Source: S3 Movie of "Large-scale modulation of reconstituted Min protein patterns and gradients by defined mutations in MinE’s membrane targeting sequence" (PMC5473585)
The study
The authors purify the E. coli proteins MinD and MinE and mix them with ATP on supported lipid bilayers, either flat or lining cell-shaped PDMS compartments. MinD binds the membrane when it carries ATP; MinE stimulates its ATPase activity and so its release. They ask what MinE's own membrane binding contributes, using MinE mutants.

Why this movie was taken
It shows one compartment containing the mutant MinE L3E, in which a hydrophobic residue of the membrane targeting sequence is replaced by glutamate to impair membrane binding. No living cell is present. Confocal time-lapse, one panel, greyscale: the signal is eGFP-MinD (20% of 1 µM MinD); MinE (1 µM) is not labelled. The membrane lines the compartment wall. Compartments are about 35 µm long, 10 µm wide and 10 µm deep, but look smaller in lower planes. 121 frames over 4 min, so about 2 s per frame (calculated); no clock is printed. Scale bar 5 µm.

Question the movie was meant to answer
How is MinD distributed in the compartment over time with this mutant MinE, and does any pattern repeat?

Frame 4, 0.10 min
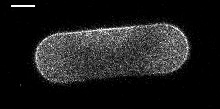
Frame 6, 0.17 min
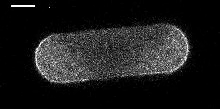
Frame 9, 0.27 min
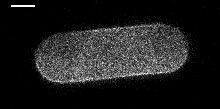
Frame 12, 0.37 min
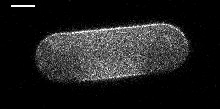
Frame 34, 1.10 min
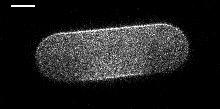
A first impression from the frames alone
On one wall the MinD coat starts at mid-length but also clears there last; it breaks first at the shoulders. Seen: this wall's coat first appears along the middle and spreads outward (0.27 to 0.37 min). During loss, gaps open near the shoulders while the middle stays coated, leaving a middle piece separate from the cap coats (1.23, 1.60 and 3.40 min; on one side at 1.93 min). A simple outward travelling pulse should clear from the middle outward, so the loss runs opposite to the filling. The other wall fills and clears in the same direction, caps inward. Inference: clearance may start anew at the shoulders, where unlabelled MinE could reach a threshold first, or clearance may spread from the lumen-side steady points near the caps. This qualifies the summary's description of a wave running outward along this wall.

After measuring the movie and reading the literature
Min protein coat breaks first beside spiral centres
In one cell-shaped chamber, the MinD coat on one long wall fills from about the middle but clears first near its two ends, in all 11 cycles, because the clearing pattern turns about two steady points inside the chamber and reaches the wall beside them before it reaches the middle.

The question is whether the MinD coat on one long wall of this single compartment fills and empties in opposite directions. It does, though the clearing half is much firmer than the filling half. What could not be tested comes first: MinE is unlabelled, there is one focal plane, and the paper supplies no second movie of this mode.

I unrolled the membrane outline over all 121 frames. The pattern repeats every 21.7 s, 11 cycles. In loss, the upper wall's shoulders empty before its middle in 11 of 11 cycles on both sides, by 1.1 s on the left and 2.8 s on the right, whatever threshold is used. In filling, the left shoulder follows the middle by 0.9 s, but the right by only 0.4 s, with the order reversed in 3 of 11 cycles and no delay left at a high threshold. The coat lasts 12.8 s at mid-wall against 10.8 and 9.9 s at the shoulders, shorter in 10 of 10 cycles. The opposite wall fills and clears in the same direction.

Inside the chamber, the oscillation turns in opposite senses about two points near the caps, in 5 of 5 time windows. The clearing front passes these points, merges, and rises to the upper wall as a U with leading arms. Interior clearing precedes wall clearing in 11 of 11 cycles at both shoulders 1.5 µm or more from the wall, and the shoulder-first order is already present in the interior. In the strip nearest the wall the lead is seen in only 7 and 8 of 11. So the reader's second idea, spread from the steady points, is supported; fresh clearing at the wall is disfavoured but not excluded out of plane.

One measurement tempers the picture of a spiral wave. The front crosses at about 2 µm/s, three times the flat-membrane L3E wave speed in Fig 1C. It may be a phase gradient in an oscillation coupled through the bulk. Why clearing is curved while filling is flat is also unexplained, and S4, with two points but one-way rotation, shows no comparable wall effect.

The paper reports the two-way rotation and draws it as arrows along the wall; its kymograph does not separate walls or onset from loss. Rotation about a fixed point in chambers, and colliding bands from counter-rotating spirals on flat membranes, are described in Caspi and Dekker. What is left is a reproducible detail of one compartment, of modest interest.

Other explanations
(1) Phase gradient of a short-axis oscillation coupled through bulk MinD/MinE, with no true front: about 20%. For: apparent speed about three times the flat wave, bands near-simultaneous along the wall. Against: singularities of opposite winding and circulation through the caps. It predicts the same pixels; speed in a larger chamber would decide.
(2) Clearance nucleates anew on the wall at the shoulders: about 8%. Against: interior precedes wall 11/11 at 1.5-3 µm depth and interior rows already show the order. For: in the outermost strip the lead is only 7/11 and 8/11; nucleation at the out-of-plane floor-wall corner cannot be excluded.
(3) Threshold, blur or interior bleed: about 3%. Against: 11/11 under five other thresholds and subtraction.
(4) Fixed wall or focus defect: about 4%. For: shoulder amplitude is lower (about 88-115 vs 137) and the right is always earlier. Against: the order is also in the interior rows.
(5) A single outward pulse along the wall, taking the paper's arrow sketch literally: contradicted for loss, 11/11.

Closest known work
Nearest other paper: PMC5217063 (Caspi and Dekker 2016, opened in passages). Same: Min patterns rotate "around a fixed point in the chamber"; spirals proposed as the underlying pattern; it recalls that on flat membranes waves form where bands from two counter-rotating spirals collide. Differs: MinE signal shown and other chamber sizes. Left as new: two opposite singular points measured in one L3E compartment, and the middle-first filling but shoulder-first clearing of one wall (11/11 for loss).
PMC5473585 (source, opened): same movie and mode; not this wall-level order in what I read.
PMC4215534 (opened in passages): short-axis oscillations in wider membrane-clad compartments; no wall front order in those passages.
PMC8175580, PMC4923923: search openings only, background.

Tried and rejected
Broad windows gave only 9/11 on the left because they include the late-clearing cap side; windows at the measured loss minima were chosen after seeing this, so they are not independent, though the full position profile and both halves agree. Fresh wall nucleation was tested by depth: rejected at depth, unresolved in the outermost strip. A core effect on dwell in S4: wall dwell 10.4-11.7 s with at most a faint dip beside the cores, not a repeat. Core drift as cause of the left-right difference: cores hardly move.

